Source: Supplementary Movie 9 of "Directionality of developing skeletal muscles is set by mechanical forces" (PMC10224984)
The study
The authors film living, anaesthetised zebrafish embryos to ask how young muscle cells in the face take on their shape and direction, and whether the developing skeleton has a part in this.

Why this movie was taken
It follows the forming adductor mandibulae (am), a jaw muscle, next to the palatoquadrate (pq) cartilage, by light-sheet time-lapse. Green is DsRed, shown in false colour, in cells of the tbx1 lineage (sparse early muscle cells; some other tissues can also be labelled). Magenta is fli1:GFP, used to follow cartilage-forming cells. The opening frame is labelled "control 39h-52h" (hours post fertilisation) and "pq cartilage"; the white arrow is not explained. The text says control, sox9a/b gRNA-injected and runx2b morpholino-injected embryos (both used to disrupt cartilage) were filmed; they probably follow one another in this file, but the last frame carries no label, so its condition is unsure. The frame interval and scale are not given for this movie.

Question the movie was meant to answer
How do the shape, direction and position of the green cells relative to the pq cartilage change over time, if at all, and do the conditions differ?

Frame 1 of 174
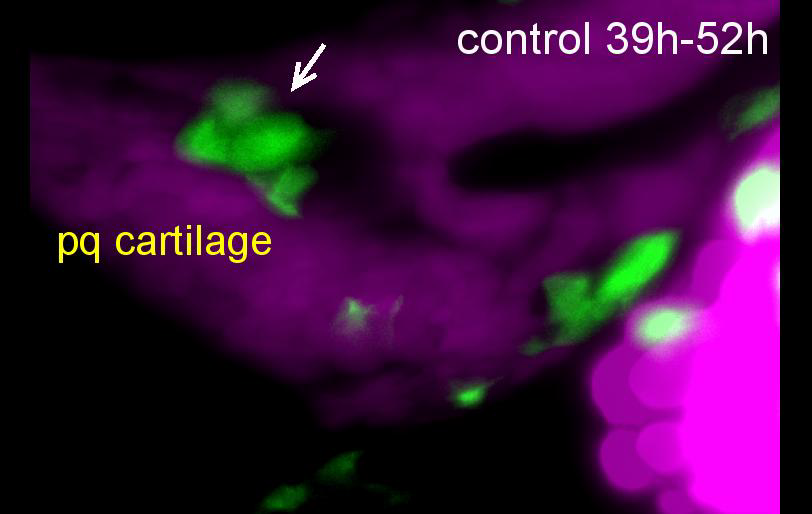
The forming jaw joins two cell populations. Cranial mesoderm of the tbx1 lineage supplies the muscle precursors, while neural crest supplies the cartilage, including the palatoquadrate, and the connective tissue around the muscle. In zebrafish generally, head myoblasts lengthen, align, fuse into fibres and anchor to skeletal elements, so that contraction of the adductor mandibulae closes the jaw. Muscle and cartilage mature at about the same time, and crest-derived tissue is known to help pattern head muscle. The experiment asks whether the growing cartilage also orients the muscle cells, by comparing controls with embryos in which sox9a/b or runx2b is disrupted.

At the start, about 39 h, the presumptive adductor cells (probably the arrowed group) form a compact cluster beside the labelled palatoquadrate region. They are rounded to irregular, with short tapering edges and no clear shared axis, as expected before fibres form. The fli1:GFP tissue below them is a broad, fairly even sheet without visible stacks of chondrocytes, so the cartilage is probably still immature; fli1 also marks vessels. Nearer the yolk, whose intense signal is probably largely autofluorescence, one DsRed cell is already spindle-shaped beside a more angular one. Their identity is uncertain, but elongation is evidently not synchronous across the labelled cells.

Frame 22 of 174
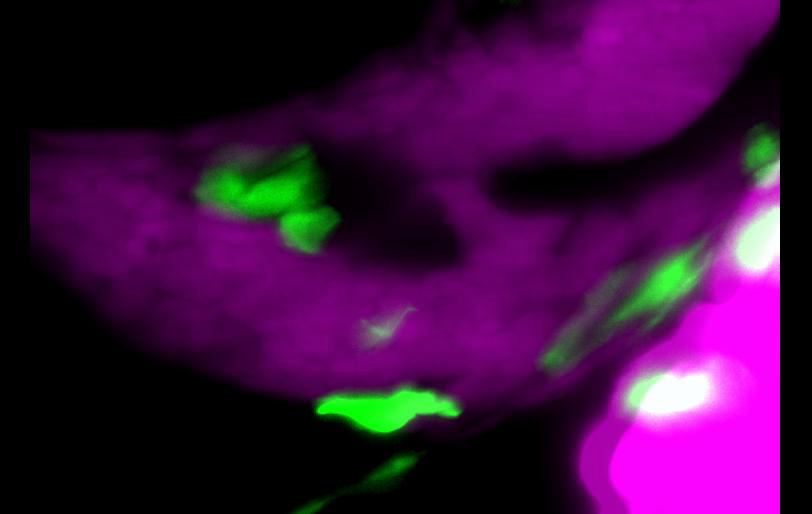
The adductor precursors are starting to reshape within their cluster, but they have not yet become a set of parallel fibres. Cells on the side away from the label's cartilage region open a shallow notch and then show a straighter, oblique edge, while the lowest cell has rounded up into a compact polygon joined to the rest by a narrow contact. Rearranging adhesions and cytoskeleton probably precede stable elongation. The opening image is held until frame 15, so all this happens over seven time points, under two hours if 39-52 h is evenly spaced.

The labelled cells near the yolk are further ahead: the spindle and its angular neighbour have become slender, nearly parallel profiles, as expected of aligning myocytes, though fusion cannot be judged. The fli1:GFP tissue is brighter but still shows no clear chondrocyte stacks. The fli1-poor gap beside the cluster first narrows, then widens in the one time point when the whole head jumps, so a change of plane probably contributes; it may hold unlabelled muscle precursors. A bright, flat cell at the lower margin appears abruptly, so it more likely moved into view than newly switched on DsRed.

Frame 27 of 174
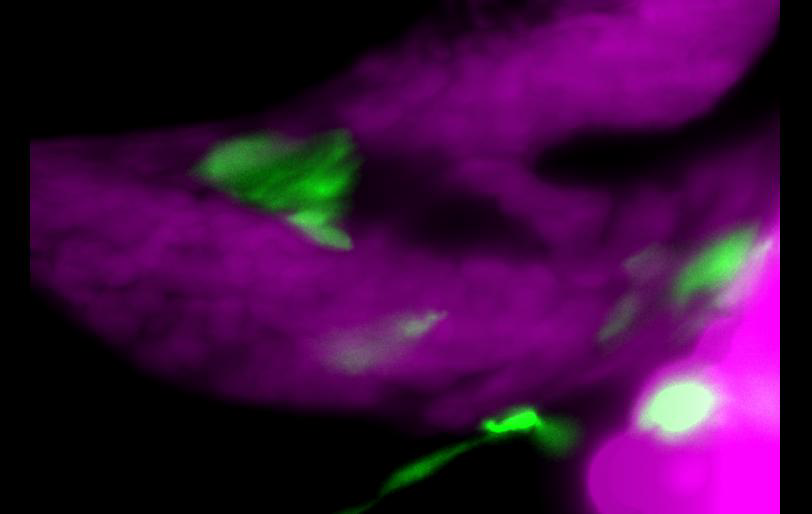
The adductor precursors are now elongating and packing side by side, turning an irregular cluster into a fan. Its middle shows several parallel, oblique streaks, probably slender cells lying edge to edge, and the broad end of the fan faces the fli1-poor gap. The lowest cell has gone from polygon to tapered spindle, but it slants the other way, so the cells gain length before sharing one axis. Cytoskeletal polarization and new end attachments probably drive this; fusion cannot be judged. The paler cell at the narrow end came and went, so the cluster's larger area is not clear growth.

The gap is filling with faint fli1:GFP signal, perhaps crest-derived cells moving in or a shift of plane. Chondrocyte stacks are still absent, so alignment here begins before obvious cartilage order.

Near the yolk, the paired spindles look shorter and broken up, probably leaving the plane. Very bright cells at the head margin change place and shape between consecutive time points, from flat to round to thin; if the same cells, they are motile, possibly leukocytes rather than muscle.

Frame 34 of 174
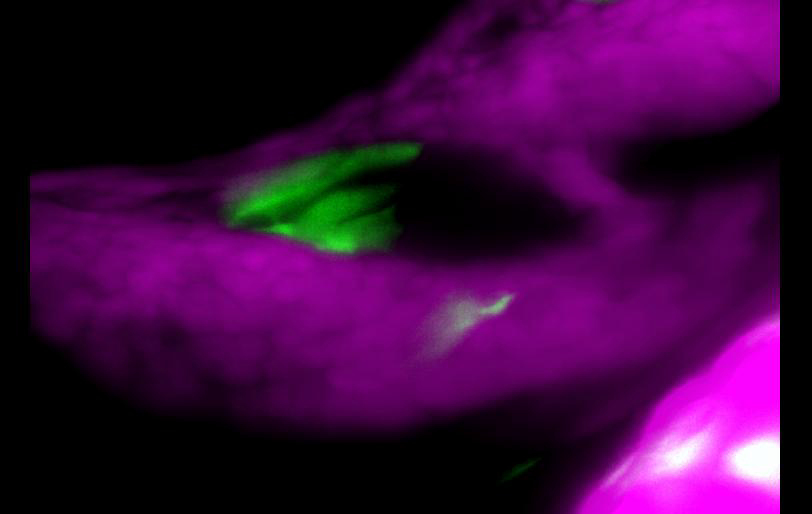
The adductor precursors have become distinct, elongated cells that mostly share an approximate axis, so the cluster now resembles a young muscle fan, about a fifth longer than before. The bright lowest cell does not simply swing into line: for several time points it keeps its opposite slant, while a fainter spindle beside it pushes a tapered tip up into the fli1-poor gap with the others. Separate tips then line the gap, and by now the uppermost cell is a long spindle along the gap's edge, while the lower cells stay shorter and broader. The steep slant of the upper cells has flattened toward the gap's long axis, and they converge at the opposite end, perhaps near a future attachment. Polarized cytoskeletal extension and guidance from surrounding tissue probably contribute; fusion cannot be judged.

The gap is dark again, so the earlier faint fli1:GFP filling was probably a plane effect. Chondrocyte stacks remain unresolved, so visible alignment still precedes visible cartilage order.

The yolk-side cells leave view. A very bright, branched cell without fli1:GFP of its own appears over the fli1:GFP tissue for two time points, changes shape and vanishes, more like a macrophage or other motile cell than muscle.

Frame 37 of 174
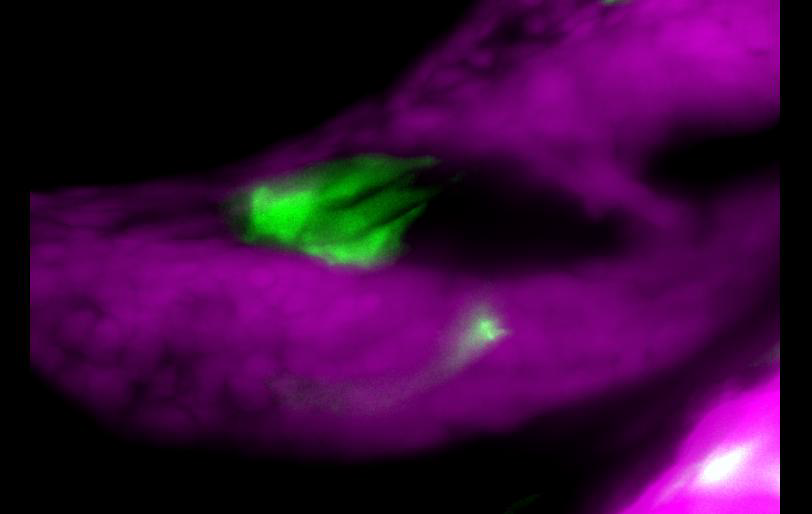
The adductor precursors are becoming a more even set of parallel cells, as the middle ones catch up with the uppermost spindle. Narrow dark slits now separate several slender profiles that run obliquely into fine tips within the fli1-poor gap. The uppermost tip goes from blunt to thin and the bundle gains no length, so the change is mainly refinement and alignment, probably through polarized protrusion and adhesion between neighbours. At the converging end, a broad DsRed-bright region builds over successive time points; this may be cell bodies packing together, or cells entering the plane.

Rounded, fli1-poor profiles outlined by brighter signal are clearer in the tissue far from the yolk, but they do not form stacks, so cartilage order still lags visible muscle alignment.

A second, fainter DsRed cell lies within the fli1:GFP tissue near the gap, where a small spiky cell has sat since the start. It keeps its place while a long, faint, curved extension trails from it, unlike the branched cell that crossed the tissue and was gone, so it is probably resident: endothelial or other muscle are possible. Another very bright cell near the yolk appears only briefly, consistent with motility.

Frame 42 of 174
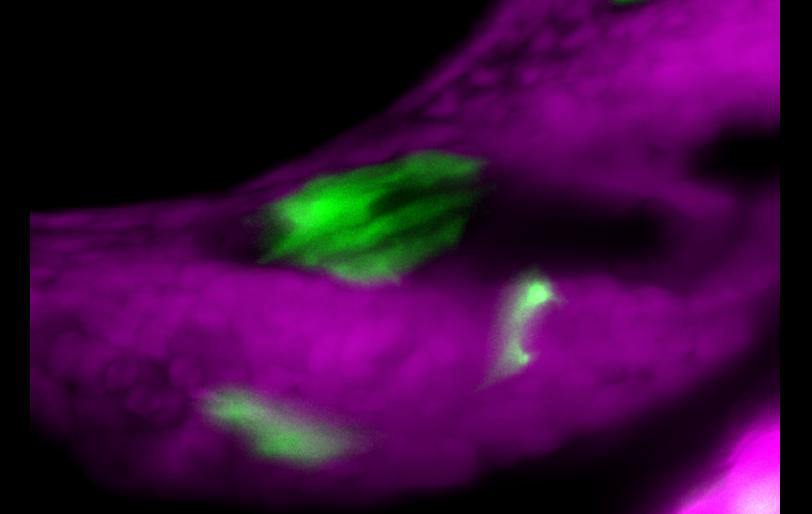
The adductor precursors are becoming a bundle tapered at both ends, rather than a fan spreading from a broad base. The bright mass at the converging end loosens within a time point or two into slimmer profiles with fine tips, so the earlier build-up was either transient packing or a plane effect. The blocky lowest cell flattens against its neighbours, and the slits now run along much of the bundle, as expected if the cells keep elongating and adhere side by side. The bundle lengthens by about a sixth, as fine tips extend at both ends; its displacement is largely shared with the surrounding tissue, so it is not clear migration.

The long curved cell over the fli1:GFP tissue now looks like two: the faint bridge thins, then disappears, leaving a hooked cell beside the gap and a separate spindle. The bridge may have retracted or left the plane; their identity stays open. Nearby fli1:GFP tissue shows rounded outlines, but no chondrocyte stacks.

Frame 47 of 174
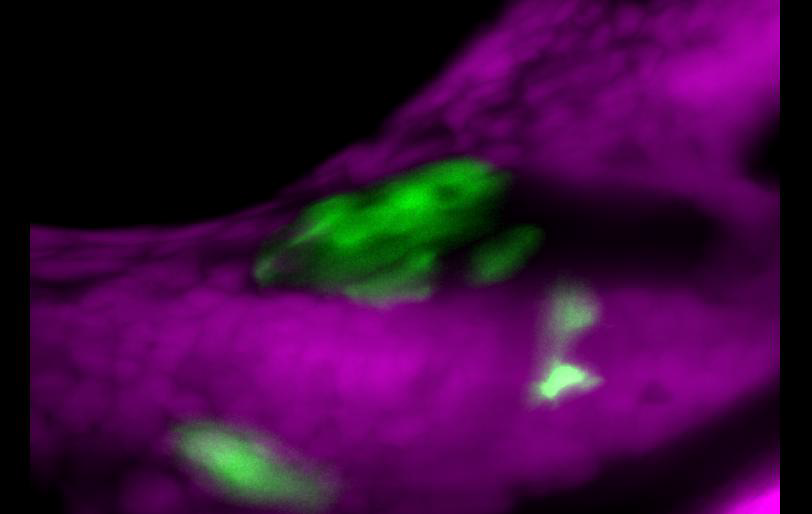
The adductor bundle lengthens along its existing axis, by roughly 15% end to end, and then loosens at the edge facing the fli1-poor gap. Most of the gain comes within the first two time points, as several tips push into the gap and the opposite end narrows. The bundle lengthens relative to itself, so whole-head drift cannot explain it; polarized extension or cells sliding past each other probably does. The lowest gap-side tip then separates, thickens and becomes a short oval still tilted with the bundle. It may have shortened after losing lateral adhesion, or its connection may have left the plane. The slits blur at the same time, which need not mean fusion.

The hooked cell over the fli1:GFP tissue stays put while its bright mass shifts between its ends and its lower process extends and withdraws. A little fli1:GFP follows its outline, which the equally bright roaming cells lacked, so it is probably a tbx1-lineage vascular cell remodelling in place rather than muscle. Chondrocyte stacks are not yet clearly resolved, so the muscle axis remains ahead of visible cartilage order.

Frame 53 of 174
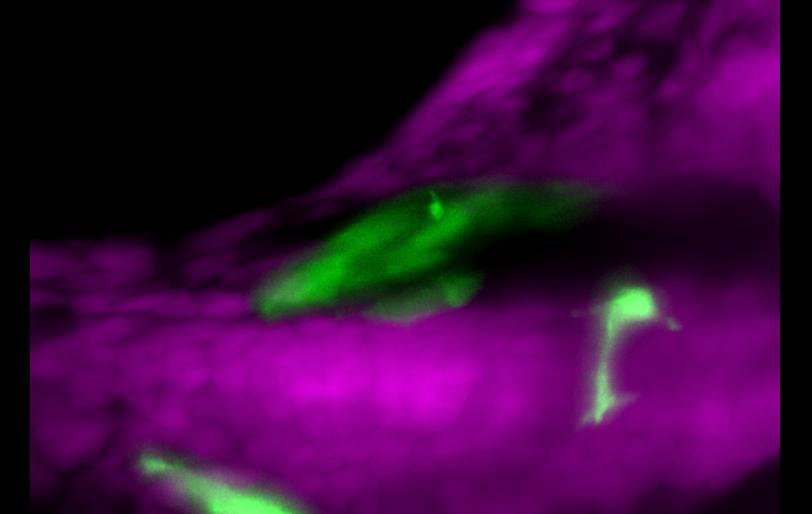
The adductor bundle gains length along its upper edge while one cell at its lower edge collapses. The uppermost cell sends a faint, tapering process far along the fli1-poor gap, making the main bundle about a third longer. The hooked cell also moves away from the converging end, so tissue stretch or a plane shift may contribute. The remaining cells become smoother, parallel spindles; fusion still cannot be judged.

The detached oval first stretches into a thin spindle with a frayed tip. Within one time point it becomes a ragged, blebbed knot with small fragments, then a compact ring-like sphere beside the lowest cell, and finally a dim patch. A myocyte that loses its end attachment may recoil, but the blebs and fragments suggest death and perhaps engulfment by a neighbour; no second daughter cell appears to support division.

The fli1:GFP tissue beneath the bundle brightens and shows faint cross-bands, a possible but unproven first hint of chondrocyte stacking. The hooked cell's two ends are plainly one branched, remodelling cell.

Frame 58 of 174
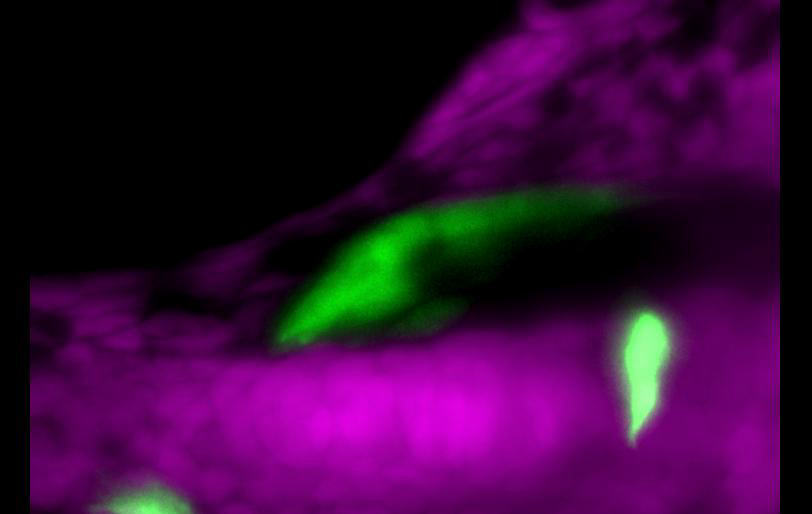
The adductor bundle keeps its long reach along the gap while its mass redistributes. The uppermost process stays extended and brightens along its length, so it is a sustained elongation rather than a brief protrusion, although the bundle as a whole gains only about 5%. The converging end has gathered into a broad wedge, leaving a notch beneath the slender arm, while the lowest cell dims, probably leaving the plane or shrinking. The slits blur again, but fusion cannot be judged.

Beneath the bundle, the fli1:GFP tissue now shows several cross-bands and a firmer upper border. This strengthens the earlier hint that chondrocytes are flattening and stacking, probably as palatoquadrate. It becomes visible only after the muscle cells have aligned, which does not rule out earlier signals from cartilage precursors.

The hooked cell progressively withdraws its side branches into a smooth teardrop, perhaps before moving or dividing. A very bright, ragged cell crosses past the bundle's tip and is gone within about three time points, far faster than the muscle remodels, so it is probably a leukocyte.

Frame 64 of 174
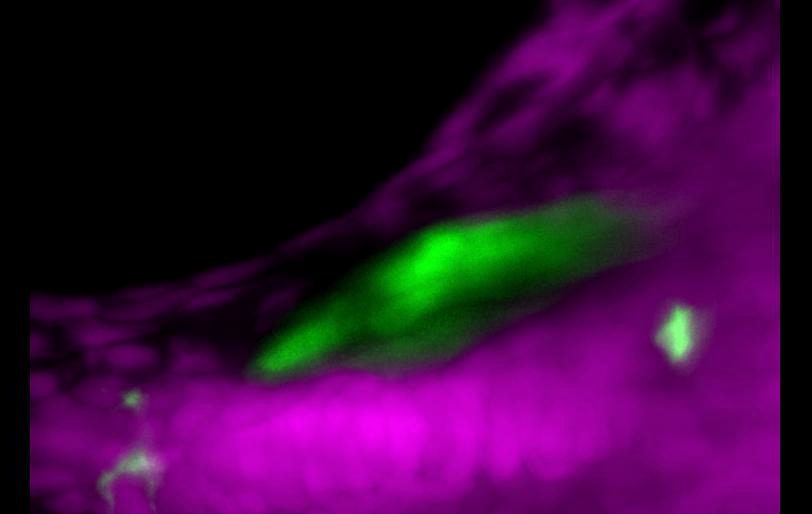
The adductor bundle fills out from a bent arm into a thicker, spindle-shaped muscle, lengthening by roughly 15%. First the last separate cell beneath it is lost: its outline becomes a dim ring-like sphere, then a thin shard in the gap, and is gone within three time points. This echoes the blebbing cell seen earlier, so it may be dying, though leaving the plane would also explain it. The notch beneath the slender arm closes gradually from its converging end, where a diffuse DsRed strip appears and then spreads along the whole lower edge, parallel to the brighter cells. Lower cells may be elongating to join the upper ones, though tissue rotation bringing deeper cells into the plane could also contribute. Streaks remain blurred, so fusion is unproven.

The fli1-poor gap narrows as fli1:GFP tissue closes around the bundle. Beneath it, the cross-bands become finer, more numerous and spread toward the hooked cell's end, now strongly suggesting stacked palatoquadrate chondrocytes. Muscle and cartilage therefore run roughly alongside each other, but this alone does not show which guides which.

The teardrop cell shrinks steadily to a small, angular profile without visibly dividing, so it is probably contracting or leaving the plane. At the lower margin, another bright cell extends branches, then thins and fades, resembling a motile leukocyte.

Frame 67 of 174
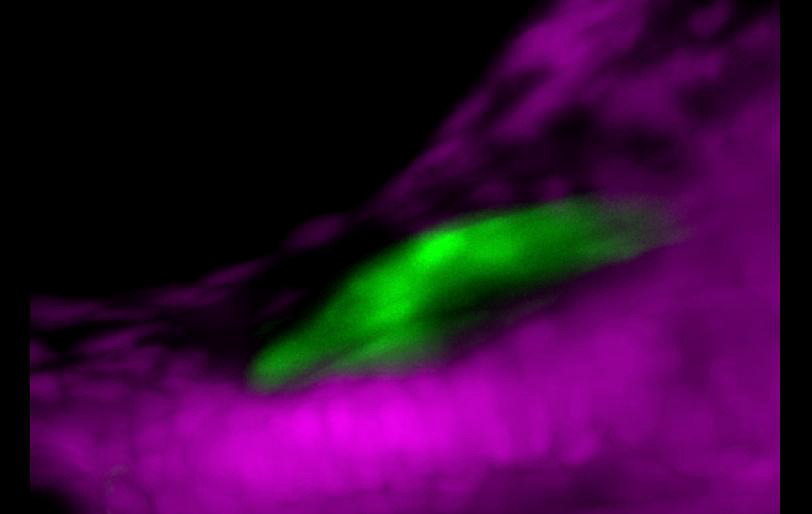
The adductor bundle holds its length and axis, while the DsRed-positive cells within it become easier to tell apart. Along the cartilage-facing edge, the faint lower strip brightens near the converging end into a distinct slender profile. A dark slit separates it from the upper cells, so at least these have not visibly merged. The narrow waist between the converging tip and the mid-bundle also fills in, probably as neighbouring cells overlap more closely. Farther along, a dark cleft reopens beneath the upper arm with only a thin DsRed thread left at its edge, so the notch's earlier closure was not lasting or complete.

The teardrop cell dims and disappears within two time points, without visible fragments or daughter cells. The branched cell at the lower margin fades too, and the palatoquadrate cross-bands soften toward the gap-side end. A small plane shift could explain all three, so none is evidence of death or loss of cartilage order; the remaining bands still support stacked chondrocytes.

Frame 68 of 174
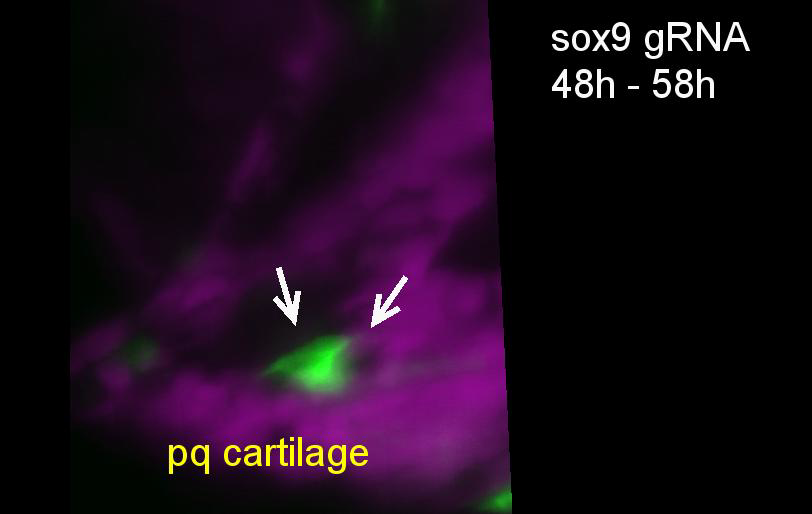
The jaw now shown belongs to a different embryo, injected with sox9 gRNA and filmed from 48 to 58 h, so the control muscle has not collapsed. Sox9 drives crest cells into the chondrocyte programme, including cartilage matrix genes such as col2a1; disrupting it should impair cartilage while leaving the tbx1-lineage muscle cells to differentiate.

The DsRed-positive cells beside the labelled palatoquadrate region form a small, compact triangle, with one short tapered point along the tissue border and another corner at its upper edge. They have some polarity but no parallel spindles. If control time points were evenly spaced, control cells were already a long bundle by about 48 h, so these cells may be delayed or lack orienting cues. Sparse labelling, viewing angle, general developmental delay and unknown scale could also explain this.

The fli1:GFP tissue persists, so crest-derived cells are probably present, but it shows no chondrocyte cross-bands. Because control bands were only just emerging near this age, their absence is not yet proof of cartilage loss.

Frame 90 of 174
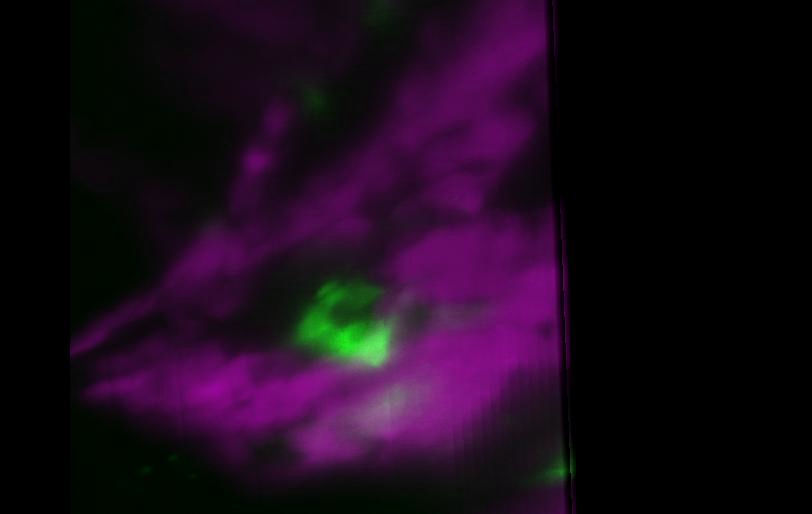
The sox9 gRNA embryo's DsRed-positive cells are rearranging without forming a parallel bundle. They first resolve into a slender upper cell, roughly along the tissue border, lying over a rounder one, so some can still elongate. Within a few time points that order is lost: the tapered point toward the fli1-poor gap shortens, the group turns lumpy, and it opens into a C-shaped cluster around a DsRed-poor centre. It spreads more across the border than along it, by about half versus a fifth, unlike the control fan lengthening on one axis. The cells are probably still remodelling protrusions and contacts without stable end attachments or an orienting cue. The centre may hold an unlabelled precursor, and rotation or a deeper plane could also reveal this arrangement. Upward displacement is shared with surrounding tissue, so it is not clear migration.

The fli1:GFP tissue remains extensive but shows no chondrocyte cross-bands. A diffuse DsRed patch appearing within it may be a deeper, out-of-focus cell.

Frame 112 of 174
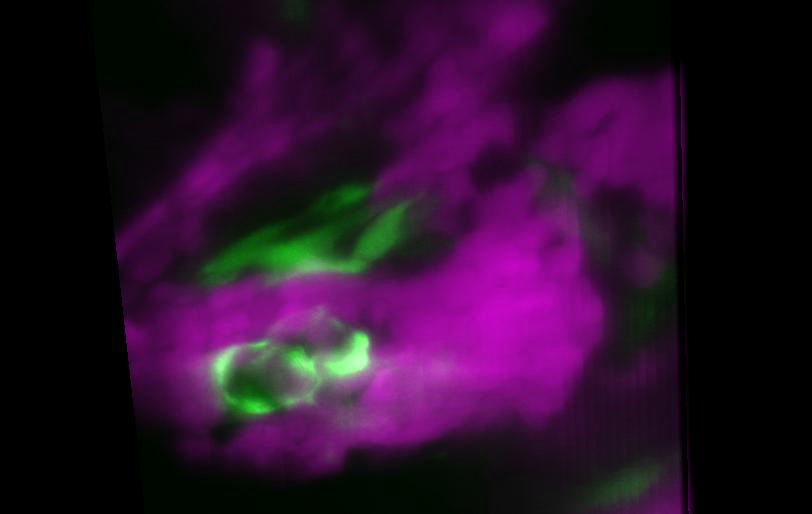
The sox9 gRNA embryo's muscle cells can still elongate and roughly align, but they form a loose array rather than a tight bundle. The C-shaped cluster first separates into a slender cell within the fli1-poor gap and a blocky one at its border. The blocky group briefly extends a tail, then shows broad polygons before several oblique spindles appear side by side. They now form a sheet about twice as long as the cluster was, but one spindle stands apart at a steeper angle and dark spaces persist. Intrinsic polarization may therefore survive poor cartilage cues, with alignment arriving late. Rotation may have revealed some of these cells, and fusion cannot be judged.

The fli1:GFP tissue brightens but still lacks chondrocyte cross-bands, consistent with impaired cartilage differentiation. Within it, DsRed-bright shells abruptly replace irregular patches and become larger rings around dim centres. A similar ring lies at the end of the palatoquadrate in another movie of this study, beside cartilage that does form bands, so the shells need not result from losing sox9. Cells lining a vessel or a pharyngeal epithelium are more likely than phagocytes or swelling cells, but their identity is unproven.

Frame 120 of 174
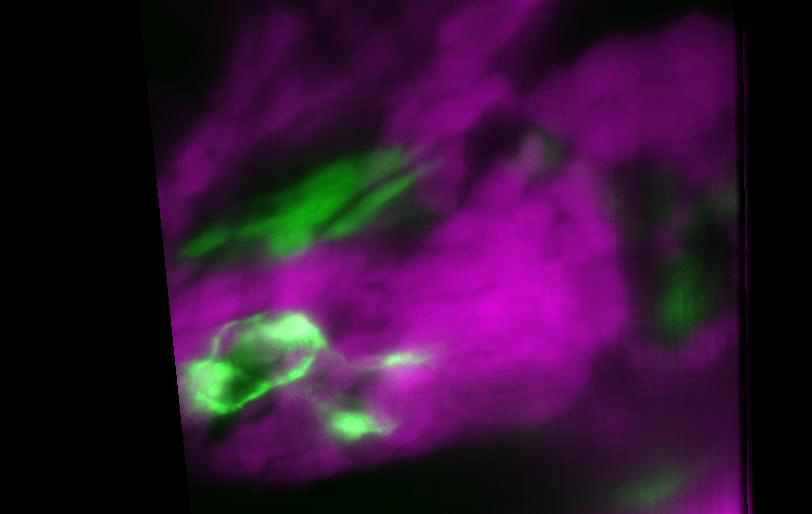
The sox9 gRNA embryo's muscle cells pull into a more orderly bundle, so alignment is slowed or loosened rather than blocked. The array first bunches into a shorter wedge while the outlying spindle thins and stays steep. From about the fifth time point the array stretches again, ending roughly a seventh longer than at the start, and the spindle swings nearly parallel to it, with a narrow slit between them and both tapering into the fli1-poor gap. Polarized extension and renewed adhesion probably drive this; rotation could contribute, and fusion cannot be judged.

The fli1:GFP tissue shows faint rounded outlines but no chondrocyte cross-bands, so this alignment occurs without visible cartilage stacking, though residual crest cues remain possible.

The DsRed shells regroup within a few time points into one lobed, continuous rim that persists, with a fine strand and bright patches appearing nearby. Persistence makes simple swelling and death less likely; vessel-lining or pharyngeal epithelial cells wrapping a space or other cells are possible, but their identity stays open.

